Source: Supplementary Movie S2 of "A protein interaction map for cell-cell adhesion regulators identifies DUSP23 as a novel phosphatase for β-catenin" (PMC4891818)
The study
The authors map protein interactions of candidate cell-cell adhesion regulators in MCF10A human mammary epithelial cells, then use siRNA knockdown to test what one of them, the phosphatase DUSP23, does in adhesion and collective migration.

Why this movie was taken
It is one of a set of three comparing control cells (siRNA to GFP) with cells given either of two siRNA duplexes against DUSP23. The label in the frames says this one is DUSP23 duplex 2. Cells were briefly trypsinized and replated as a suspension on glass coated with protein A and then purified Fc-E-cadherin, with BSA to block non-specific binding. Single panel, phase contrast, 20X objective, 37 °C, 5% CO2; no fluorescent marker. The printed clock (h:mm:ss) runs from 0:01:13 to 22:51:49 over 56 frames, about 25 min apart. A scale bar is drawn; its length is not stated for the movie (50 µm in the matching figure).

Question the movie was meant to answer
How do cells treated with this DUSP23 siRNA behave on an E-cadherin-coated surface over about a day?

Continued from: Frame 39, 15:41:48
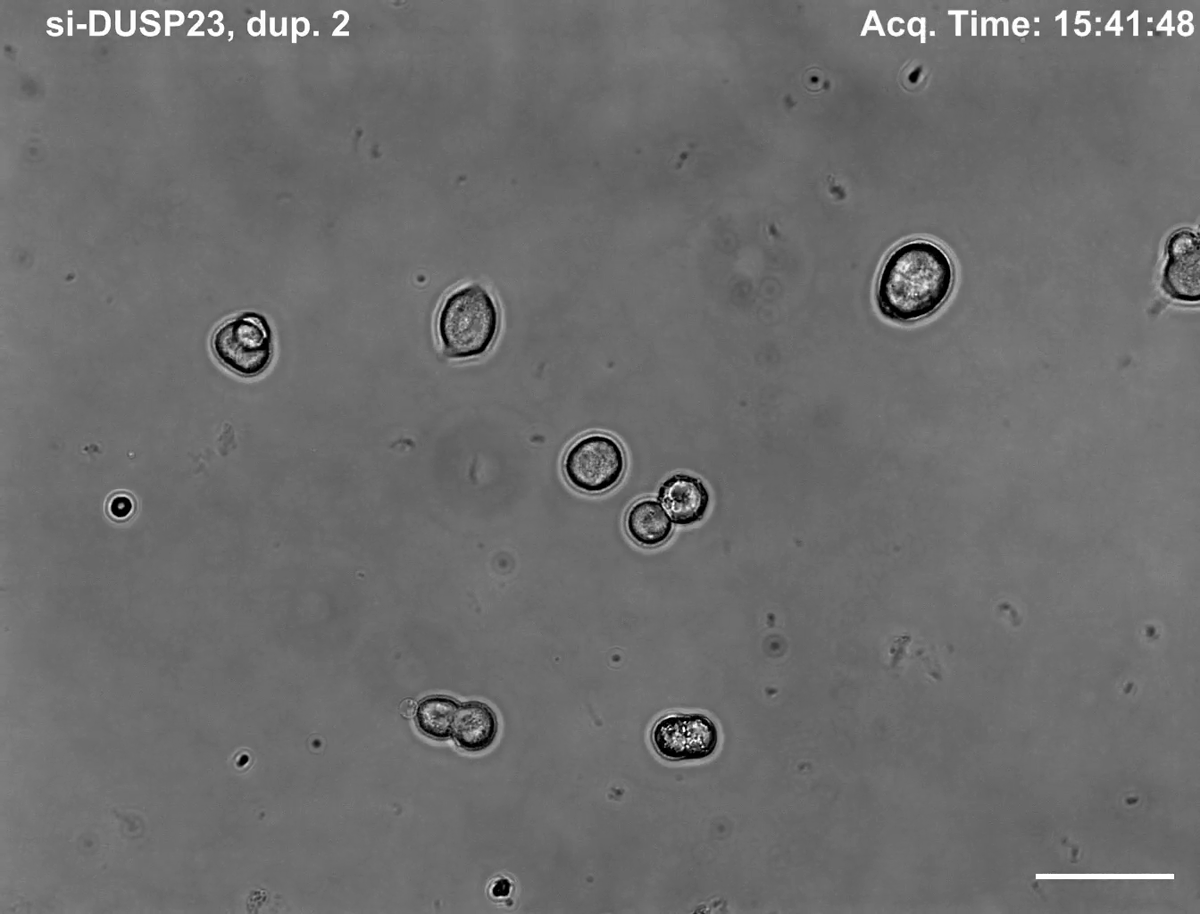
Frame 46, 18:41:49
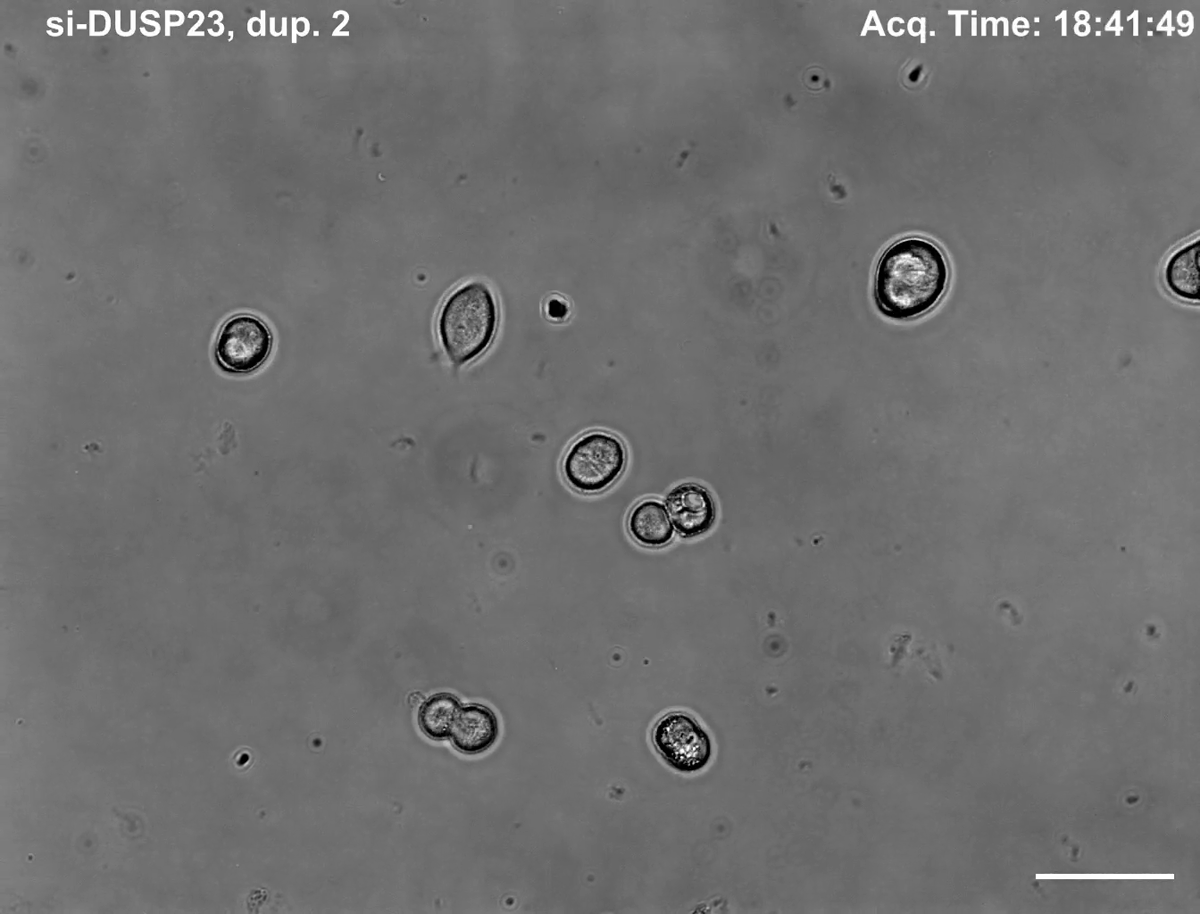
The cells keep turning contacts into compact clusters rather than spreading on the cadherin layer. The lower right daughters lose their waist by about 16:41 and stay close to a single ovoid, while the right-edge lobe is drawn into a smooth outline by 17:21. Expanding cadherin contacts and cortical tension would explain both. The lower left daughters remain bilobed.

In the left trio, the bright cell moves back within the group by 16:11, and by 18:41 the outline is nearly round with a crescent along one side. This reopens entosis as a possibility, but a cell stacked on top would look similar.

The rough cell's earlier small vacuoles are joined by one large round inclusion, perhaps from vacuole fusion, stress or engulfed material. The cell briefly overlaps its partner near 17:51, then returns to lying beside it.

The spindle cell, still blunt at 16:11, is tapered again by 16:41 and holds its pointed tail to 18:41, so a lost foothold can be rebuilt. Small dark bodies drift far while the cells hold position, suggesting weak attachment without spreading.

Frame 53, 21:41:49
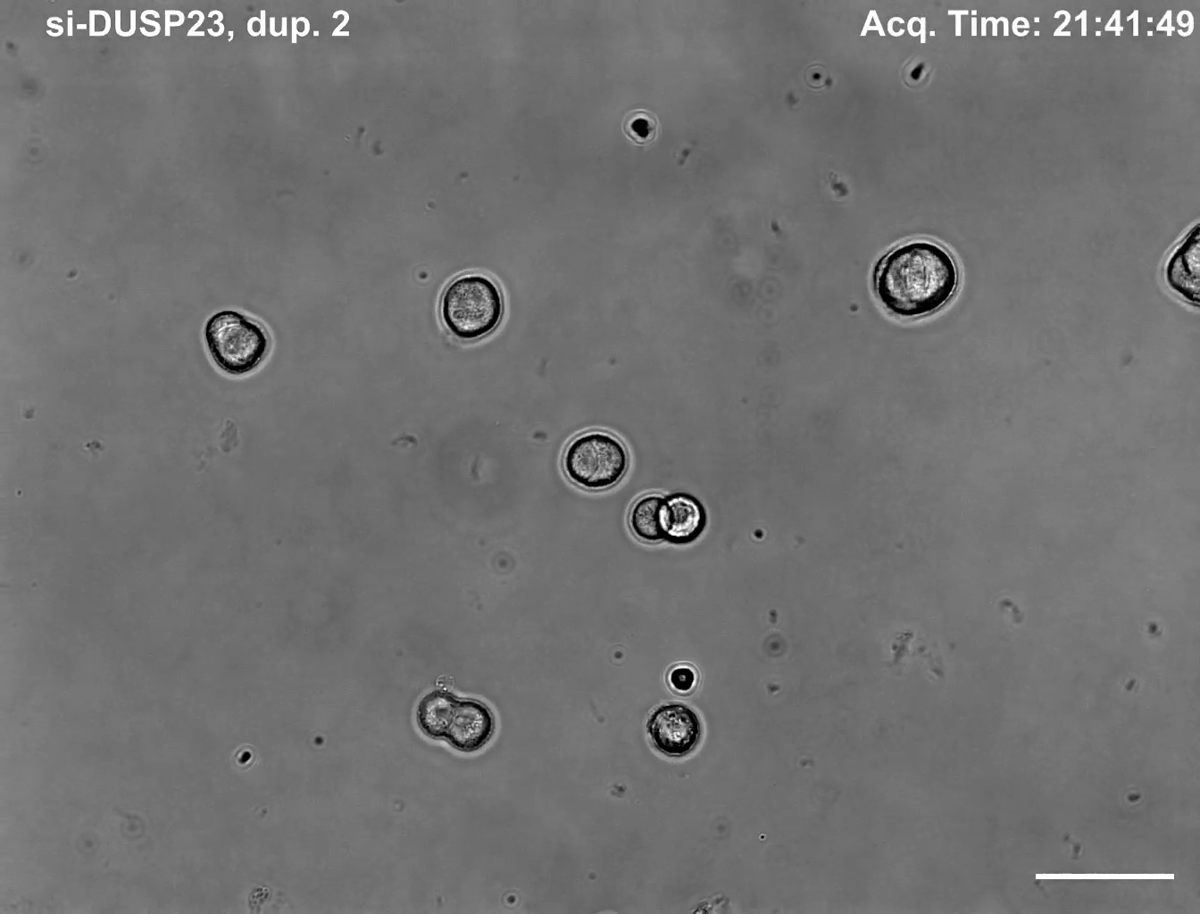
The last clearly anchored cell gives up its polarised shape: the spindle cell is still tapered at 20:21, rounds to a blunt teardrop by 20:41 and is nearly spherical by 21:41, without leaving its place. Its adhesions probably released while cortical tension pulled the tail in. Its two earlier roundings reversed within about an hour without division, which supports that reading, but this one has already lasted as long. Mitotic rounding would look the same, and division could decide between them, but none is visible yet. Either way, its anchorage never led to stable spreading.

Cohesion among cells persists. The upper right cluster turns its long axis but stays compact, and the lower right daughters tighten from an ovoid to a near sphere by 20:41. The lower left pair keeps its waist. The left trio, by contrast, regains a notch and side lobe from 21:11, so its compaction is not fixed; this again favours a mobile, stacked cell over stable engulfment.

The rough cell rounds up, bright and smoother-edged, by 19:31 and keeps overlapping its partner, probably lifted onto it rather than forming a broader junction.

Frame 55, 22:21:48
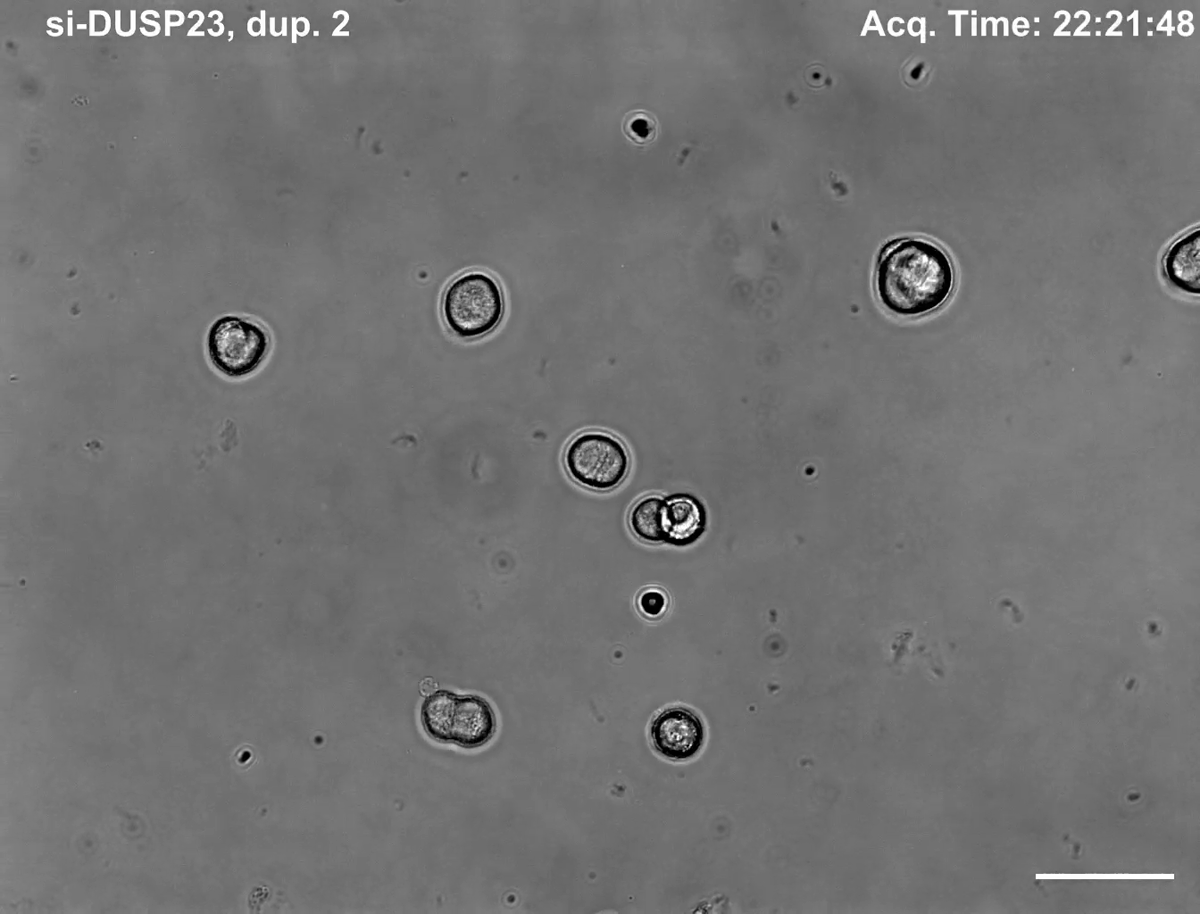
The lower left daughters, until now the exception, begin to compact: by 22:21 their waist is shallower and they lie broadly flattened against each other. Their contact has probably widened as cadherin and cortical actomyosin pull the free surfaces together, so the bilobed shape I stressed looks more like slow compaction than a refusal to compact, if this holds. A small pale vesicle at their edge could be a bleb or debris.

The other groups remodel without breaking up. The left trio draws in its side lobe, leaving a small notch, and the upper right cluster rounds while a thin crescent-shaped cell becomes clearer along its upper left margin, flattened over its neighbours. A faint seam within the chain's doublet suggests that its daughters remain separate cells inside one smooth outline.

The former spindle cell stays rounded, slightly oval and undivided, so mitosis remains unproven. The rough cell's overlap with its partner is unchanged. After 22 hours, cohesion still exceeds spreading; without the control, this cannot be assigned to DUSP23 loss.

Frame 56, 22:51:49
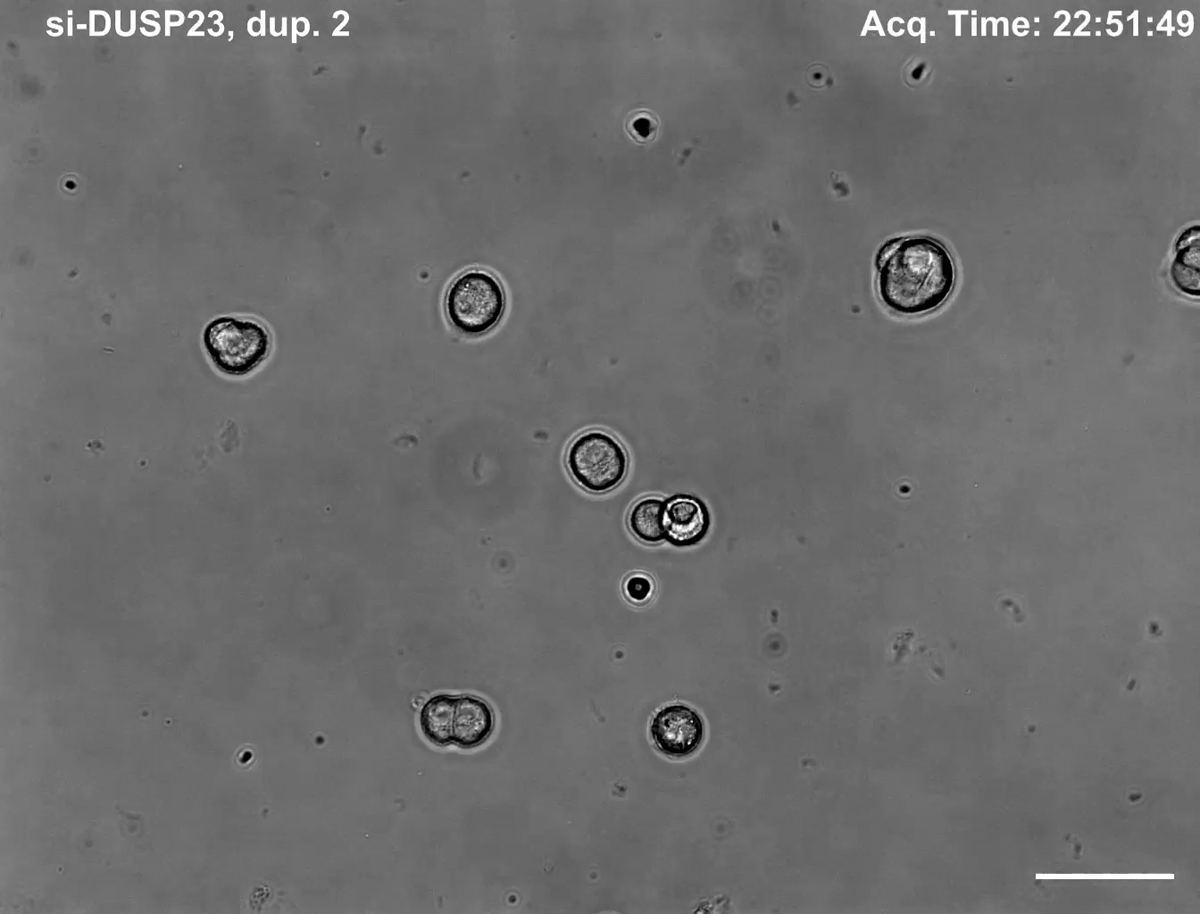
The cells end the day as they spent most of it: rounded, cohesive and not spread on the cadherin layer. The lower left daughters keep the wide contact they gained, now with a straight seam between them and shallow notches at each end. Their compaction has therefore held for this interval, and the straight seam suggests roughly balanced tension on both sides.

Elsewhere tightening is reversible. The left trio's notch deepens as its side lobe re-emerges, the crescent cell bulges further from the upper right cluster, and the right-edge group shows two lobes with a boundary between them. Fluctuating cortical tension or rotation could explain these changes; a division at the edge is also possible.

The rough cell's round inclusion stands out against a bright crescent, so a large vacuole or an engulfed body is likely. The former spindle cell remains undivided about two hours after rounding, which modestly favours adhesion release over mitosis. In the companion movies at this clock time, many GFP-siRNA cells lie flat in joined sheets and some cells given the other DUSP23 duplex have also flattened, so the absence of spreading here is unusual for this surface and consistent with DUSP23 loss, though each movie shows one field.

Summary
DUSP23-siRNA cells meet cadherin in two forms: fixed on the glass and mobile on neighbours. In epithelia generally, bound cadherin recruits catenins and actin, and protrusion must then outpace cortical tension for a cell to spread. Here the cells stayed rounded without broad lamellipodia from 0:01 to 22:51. Some shifted or left early, so grip was weak or uneven. The exceptions were limited. The right-edge daughters showed an angular outline and perhaps a thin fringe around 6:11–7:01, next to a particle on the glass. One large single cell took a tapered, anchored shape from 7:51, its tail ending on a small speck; it rounded and re-tapered twice between 14:31 and 16:41, then rounded lastingly by 20:41.

Cells engaged each other more strongly. Several divided, the first at the right edge at 3:21 and the last clear one by 14:31, and most daughters then drew together: the chain's doublet by 12:51, the upper right cluster by about 14:01 and the lower right pair by 16:41. The lower left pair waited until 22:21. Widening cadherin contacts under actomyosin tension probably drove this. It was partly reversible, as the left trio's returning notch showed.

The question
Cells given this DUSP23 duplex survive in part, divide and cohere over the day, but do not spread broadly on E-cadherin. The frames at 0:01, 4:01, 12:51, 18:41 and 22:51 show this: outlines stay round or compact, apart from the spindle cell (12:51, 18:41). Many cells keep their places, so some attachment is likely, but adhesion strength is not measured.

The companion movies make this informative. In the GFP-siRNA control, two groups begin to flatten by about 3:22, form sheets by 7:02 and keep enlarging, although several cells stay round to the end. With the other DUSP23 duplex, a few cells flatten, from about 10 hours. From 2 hours to the end, the area covered by cells rises roughly 70% in the control, 40% with the other duplex and 13% here. Reduced or delayed spreading after DUSP23 knockdown is therefore supported by two duplexes. It rests on one field each, with different starting numbers and groupings, and the movies report neither knockdown nor mechanism. Replicate fields and rescue with siRNA-resistant DUSP23 would test it.

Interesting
First, cells divide without spreading, and their daughters compact at different speeds (3:21–22:51). Adhesion between cells may mature where adhesion to fixed cadherin does not. A poor coating alone is unlikely, since control cells spread on the same kind of surface, unless coating varied between wells. The divisions and compaction are fairly certain, the cause is not. Calcium chelation, cadherin-blocking antibody, myosin inhibition and varied ligand density would test it.

Second, the spindle cell's taper comes and goes between 7:51 and 20:21, starting when its tail reaches a speck on the glass. Release and renewal of a local foothold is favoured over mitosis, since no division follows by 22:51. The foothold may be the speck rather than cadherin. A DNA label and antibodies blocking integrin or cadherin would separate mitosis, cadherin anchorage and secreted-matrix anchorage.

Third, the rough cell contains a large round inclusion inside a bright crescent (22:51), and the left trio shows a crescent around a bright cell (12:51). Entosis, in which an unanchored cell pushes into a neighbour through adherens junctions and actomyosin force (PMC5505699), could explain either, as could vacuoles or stacking. Confidence is low, and the trio's rearrangements favour stacking. Confocal membrane and lysosome imaging, with ROCK inhibition, would distinguish them.

